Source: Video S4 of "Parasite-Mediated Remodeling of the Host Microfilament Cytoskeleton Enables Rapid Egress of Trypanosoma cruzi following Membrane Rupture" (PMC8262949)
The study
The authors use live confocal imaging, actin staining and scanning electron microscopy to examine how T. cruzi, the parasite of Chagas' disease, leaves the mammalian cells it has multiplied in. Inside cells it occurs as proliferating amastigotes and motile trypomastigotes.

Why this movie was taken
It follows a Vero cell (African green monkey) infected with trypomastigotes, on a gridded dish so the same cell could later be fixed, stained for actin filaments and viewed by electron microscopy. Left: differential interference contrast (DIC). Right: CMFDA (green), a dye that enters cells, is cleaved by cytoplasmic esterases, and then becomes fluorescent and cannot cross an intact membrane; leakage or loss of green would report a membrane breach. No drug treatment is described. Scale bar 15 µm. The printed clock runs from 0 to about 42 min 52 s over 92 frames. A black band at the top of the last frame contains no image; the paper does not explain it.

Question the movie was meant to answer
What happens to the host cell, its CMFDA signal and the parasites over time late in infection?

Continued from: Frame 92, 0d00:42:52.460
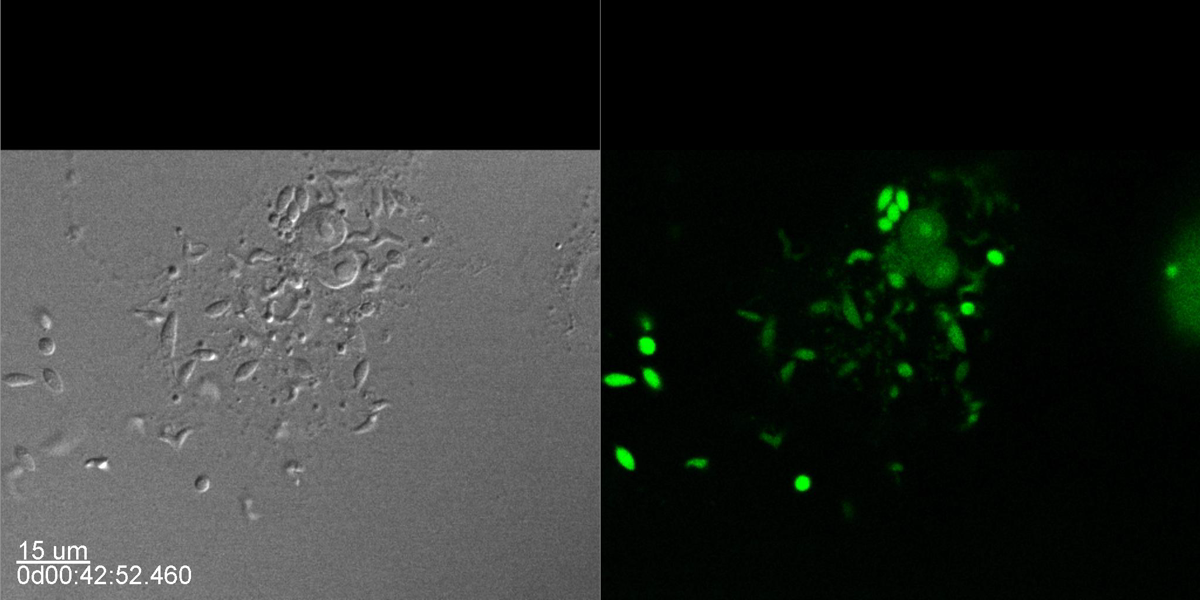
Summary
Trypomastigotes confined in a binucleate Vero cell churn its cytoplasm and press against a plasma membrane that holds until it fails abruptly. From 0:00 to 39:34 the host keeps its cleaved CMFDA. Short dips are shared with the neighbouring cell or the outside strand, so they reflect focus. Nuclear dye also fades by roughly a tenth over this time, which bleaching or a very slow leak could explain. Parasite profiles rearrange between images and repeatedly enter and leave the thin margins, especially the upper-right extension. Most lie over corners that hold faint CMFDA, so they are probably still in host cytoplasm. Free parasites come and go from about 6:07 and become numerous from about 32:02, but none is seen crossing this host's membrane.

At 40:02 parasites bulge from the lower margin, dye hazes the medium beyond it and the cytosol dims by about a fifth. By 40:30 about three quarters of the cytosolic dye is gone while the neighbour stays bright: the host has lysed. Parasites disperse over at least two minutes. By 42:52 some lie free, probably carried by fluid, while others stay around two anchored, weakly labelled nuclei, probably held by cytoskeletal and membrane remnants. The released parasites keep their own dye, so their membranes remain intact.

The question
The movie answers this partly. It clearly shows that this host retained CMFDA for about 40 minutes, then lost most of its cytosolic dye within a minute as parasites spread outward. The frames at 0:00, 8:57, 20:15 and 30:37 show retention; 40:02 shows the onset and 40:30 to 42:52 lysis and dispersal. Parasites moved throughout and kept their label after release.

The bulge suggests that the membrane opened at the lower margin, but the tear itself is not resolved. The movie does not show whether a small leak or unseen exit came first, or whether parasite force, cortical weakening or another change triggered rupture. In the paper's companion movie with propidium iodide, that dye labels the host nucleus only once CMFDA is being lost, which argues against an earlier large leak in that cell. Actin is unlabelled here, there is no uninfected control, and this is one cell imaged every 28 seconds.

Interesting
1. The parasites differ in dye content: broad ovals are bright, slender forms dimmer. Stage, esterase activity, thiol content or cell volume could explain this. The difference is clear after lysis; its cause is not. Stage-specific markers with CMFDA, plus a second esterase dye, would test it.

2. Not everything is stirred or released. A spindle near the upper margin stays within a few micrometres for most of the wait, and after lysis the cluster beside the upper nucleus and several broad bodies linger while others disperse. Remnants may trap them, or they may be less motile forms. I am confident they linger, but not why. Faster imaging with live actin and membrane markers, followed by electron microscopy of the same cell, would distinguish these.

3. Parasites repeatedly fill thin, dye-holding host pockets for minutes without visible exit, so the boundary may withstand their pushing until something else weakens it. Other workers describe the host cytoskeleton as destabilizing shortly before rupture (PMC13228002). This is tentative, since the membrane itself was not labelled. A membrane marker, live actin reporter and traction-force imaging, with mild cortical disruption or inhibited parasite motility, could separate force from cortical weakening.

